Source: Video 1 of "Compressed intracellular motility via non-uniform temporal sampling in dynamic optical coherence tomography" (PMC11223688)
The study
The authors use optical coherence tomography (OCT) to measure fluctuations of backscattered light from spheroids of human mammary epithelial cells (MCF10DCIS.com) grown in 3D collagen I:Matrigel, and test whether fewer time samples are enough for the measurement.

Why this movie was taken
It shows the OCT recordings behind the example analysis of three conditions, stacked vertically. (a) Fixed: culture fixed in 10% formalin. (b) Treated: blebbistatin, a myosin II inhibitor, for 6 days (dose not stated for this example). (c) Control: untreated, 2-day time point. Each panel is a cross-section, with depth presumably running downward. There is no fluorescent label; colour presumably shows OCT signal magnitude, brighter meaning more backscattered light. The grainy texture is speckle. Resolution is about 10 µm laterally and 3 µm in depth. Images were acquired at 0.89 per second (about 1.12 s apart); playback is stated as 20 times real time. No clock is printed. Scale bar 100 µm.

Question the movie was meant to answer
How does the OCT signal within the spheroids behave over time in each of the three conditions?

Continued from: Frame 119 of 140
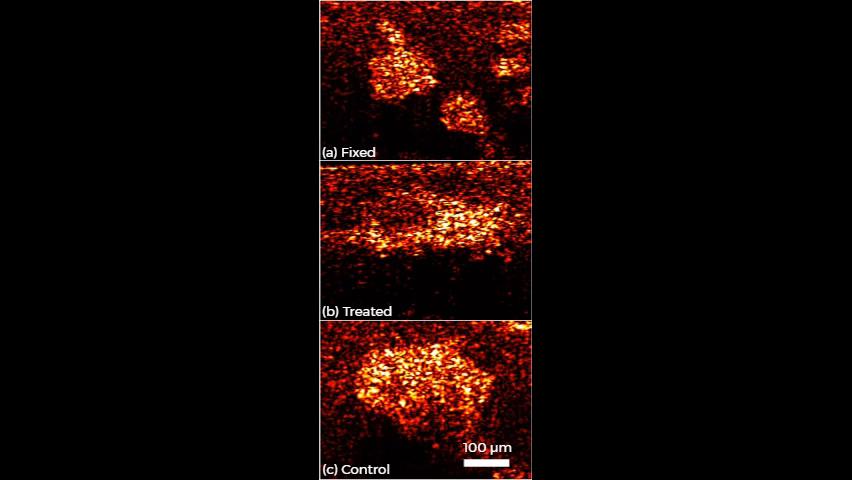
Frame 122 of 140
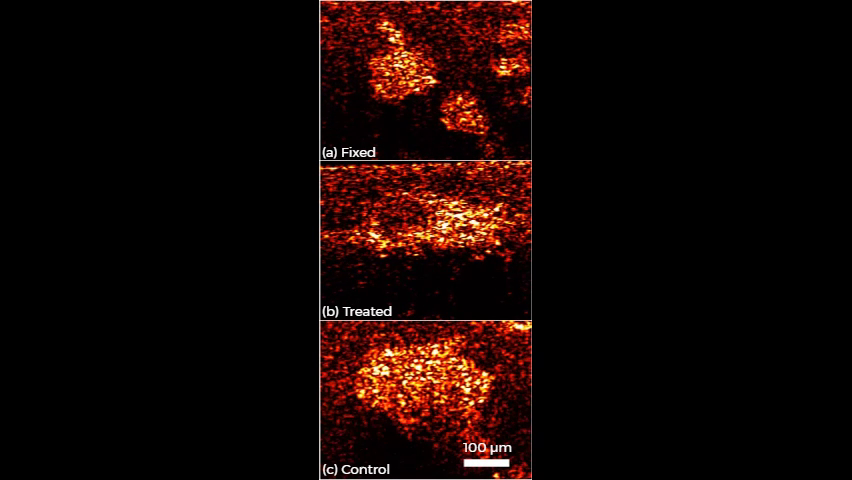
The control cells redraw part of the spheroid's interior within two OCT images, about 2 s, while a few slow scatterers remain in place. A bright grain on the underside drops out in a single image, yet the long-lived flank grain, at nearly the same depth in another part of the spheroid, keeps its position. This supports my earlier point that depth alone does not set the fluctuation rate, although the two echoes cross different cells on the way. Scatterer mobility probably varies locally, but interference could also cancel a grain whose scatterers have barely moved; the underside site partly regains its signal one image later.

The far-end cluster pulls its flat streaks back into a compact patch and the central grains regroup, again without any shift in outline. Of the two upper-edge spots, one brightens while the other shrinks slightly, so they do not fluctuate together.

The fixed spheroids keep nearly the same layout. The blebbistatin-treated cells rearrange grains within the dense mass while the lateral-sheet patch stays recognisable, consistent with residual motion of unresolved source.

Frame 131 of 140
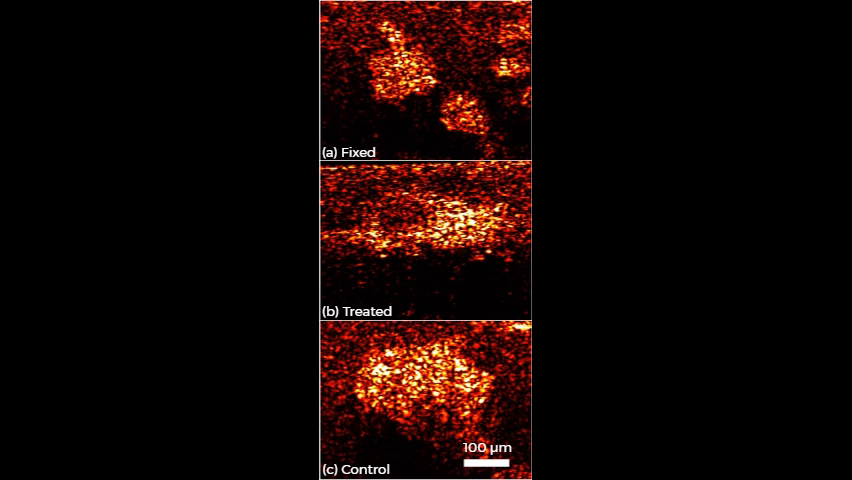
The control cells keep reshuffling their interior while the far-end region stays strongly scattering. Over roughly 6–7 s, the central grains break into fine oblique pieces, regroup and split again. The far-end cluster instead broadens and stays bright, although its grains are redrawn. This fits a lasting local abundance of scatterers with small relative movements inside it.

Near the upper part of the opposite flank, a bright patch appears and is still recognisable several seconds later, so turnover is slower there for now. Both upper-edge spots stay in place throughout, one holding its brightness and the other fading slightly, and the flank grain recovers from its recent dimming, which was therefore a fluctuation. The haze below the flank brightens slightly as the flank does, then weakens while the flank stays bright. Multiple scattering could still contribute, but their matching brightness is weaker evidence for it than I suggested.

The fixed spheroids keep their layout with small grain changes. The blebbistatin-treated cells redraw the dense mass, and their lateral-sheet patch persists before weakening, consistent with residual motion of unresolved source.

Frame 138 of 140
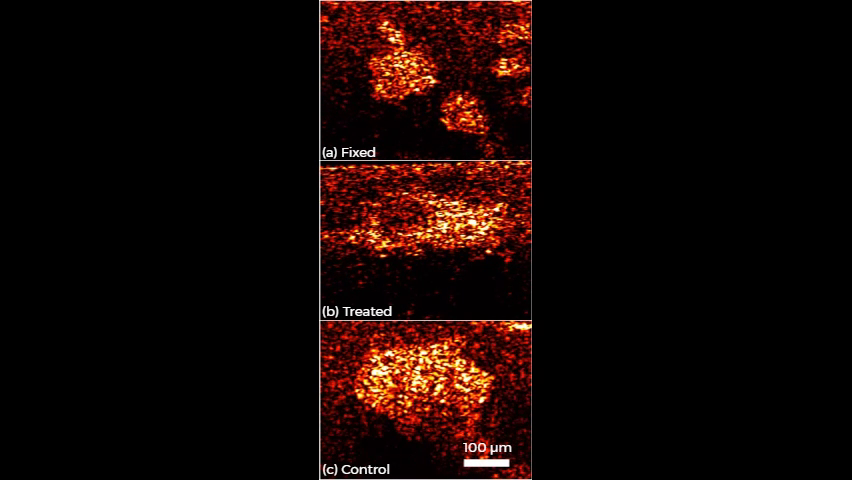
The control cells dissolve and partly rebuild their brightest scattering regions, again without changing the spheroid's form. Over roughly 5–6 s, the far-end cluster breaks into smaller grains and then regathers close to its old position. The central grains join into an oblique streak that holds for several images before fragmenting. Small relative displacements of organelles around a lasting scatterer-rich region would explain both better than material leaving and returning.

The upper-flank patch briefly lengthens and then disperses, so the slower turnover I noted there did not last. In contrast, the long-lived flank grain, one upper-edge spot and a small grain at the far-end border all stay recognisable. This supports local slow or tethered scatterers near the border, although their identity remains unknown.

The fixed spheroids keep most of their pattern, as crosslinked contents should. The blebbistatin-treated cells still redraw grains within an unchanged mass and sheet. Some motion therefore persists with myosin II inhibited, but the movie cannot separate microtubule transport, diffusion and incomplete inhibition.

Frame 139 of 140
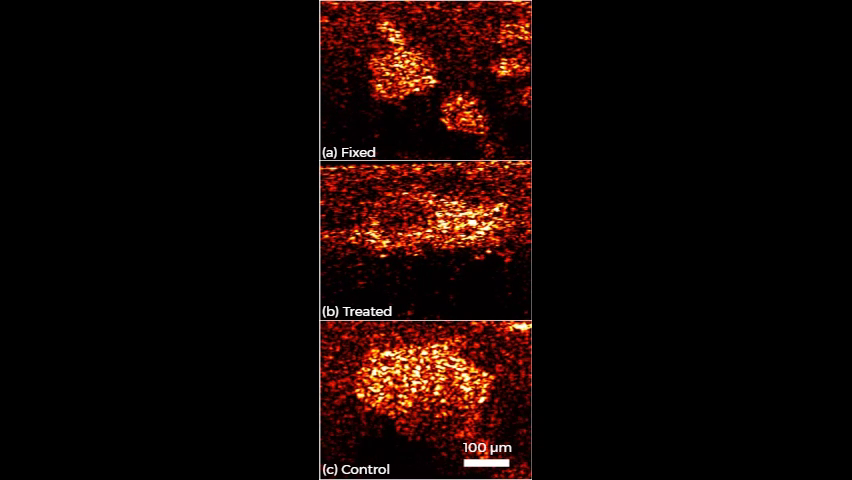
Over what is a single OCT interval of about 1 s, the control cells shift their contents enough to redraw many grains but not to erase the whole pattern, whose correlation with the previous image is still nearly 0.8. The rebuilt far-end cluster thins into a streak with a separate grain beside it, and the central patch regroups. Near the upper flank, a loose ring of grains gives way to oblique streaks. The long-lived flank grain, an upper-edge spot, the small far-end border grain and an underside grain all stay in place. Such partial memory fits organelles moving at different rates, some probably slow or tethered, rather than the spheroid shifting as a whole.

The fixed spheroids keep almost the same pattern (about 0.95), which sets how much of the control's step could be instrument noise. The blebbistatin-treated mass falls between them at about 0.85, with its long-lasting bright grain still in place, consistent with residual motion that changes the pattern less than in the control.

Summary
Living MCF10DCIS.com cells constantly move organelles and other scatterers. Relative shifts of a fraction of a wavelength change how their echoes interfere, so speckle reports motion far smaller than the OCT resolution. The movie holds 99 distinct OCT images, spanning roughly 110 s.

The control spheroid kept its outline and general brightness throughout while its interior was rewritten: the pattern's correlation with itself fell to about 0.76 after one image, 0.6 after 6–7 s and 0.3 after 45 s. Regions changed out of step, without a travelling wave or whole-spheroid contraction. The far-end cluster broke up and regathered around 69 s (frame 88) and again near the end. One flank grain and one upper-edge spot fluctuated in brightness but stayed in place throughout, suggesting slow or tethered scatterers among faster ones.

Formalin-fixed spheroids kept a correlation of at least 0.9 across the whole recording, as expected once crosslinking has immobilised cell contents. The blebbistatin-treated cells redrew grains within an unchanged mass and sheet, less than the control did. Motion therefore probably persisted with myosin II inhibited, through microtubule transport, diffusion or incomplete inhibition, which this movie cannot separate.

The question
In this recording the three conditions rank clearly: fixed fluctuates least, control most, treated in between. At 11 s the pattern correlation is 0.92–0.96 fixed, about 0.68 in the treated mass and 0.50 in the control; near 45 s it is 0.91–0.95, 0.58 and 0.30. After removing image-to-image noise, fluctuation amplitude relative to mean displayed brightness is about 0.08, 0.24 and 0.32. The treated mass and control are equally bright on average, so signal level does not explain their difference. Their fluctuating parts lose memory at about the same pace, so the treated cells differ mainly in amplitude and in holding a larger static component. Frames 45–46 show a control patch lost within about a second. In T cells blebbistatin also reduced organelle dynamics (PMC8508806), but here the cause is not shown: day 6 versus day 2, different shapes and one example per condition confound it. The display scale may also not be linear in the OCT signal.

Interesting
First, the control's flank grain and upper-edge spot, and a bright grain in the treated mass, outlast neighbours that turn over within seconds. Each could be a dense or matrix-anchored structure, or one dominant scatterer masking motion around it. I am sure they persist, but unsure of their identity. Co-registered confocal imaging of nuclei, actin and collagen would test this.

Second, the control's far-end and central regions stay brighter on average than the rest of the spheroid at their depth while their grains change (frames 88 and 131–138), and a patch about 20 µm wide between them stays dim in nearly every image. Organelle-rich zones beside a nucleus, vacuole or small lumen could explain this. Confidence is moderate that the pattern is structural and low for its identity. Angular compounding with mitochondrial and nuclear labelling would test it.

Third, the treated cells form a mass whose lateral sheet and upper arm partly enclose a space that scatters about as weakly as gel, unlike the compact fixed and control spheroids. It could be gel trapped by spreading cells, favoured by lost contractility, or a lumen, as these cells' acini can form in similar gels (PMC3495770). Confidence is low, because age and section plane differ. Age-matched vehicle controls, volumetric OCT and blebbistatin washout would test it. Adding nocodazole or ATP depletion would show how much of the residual motion is active.

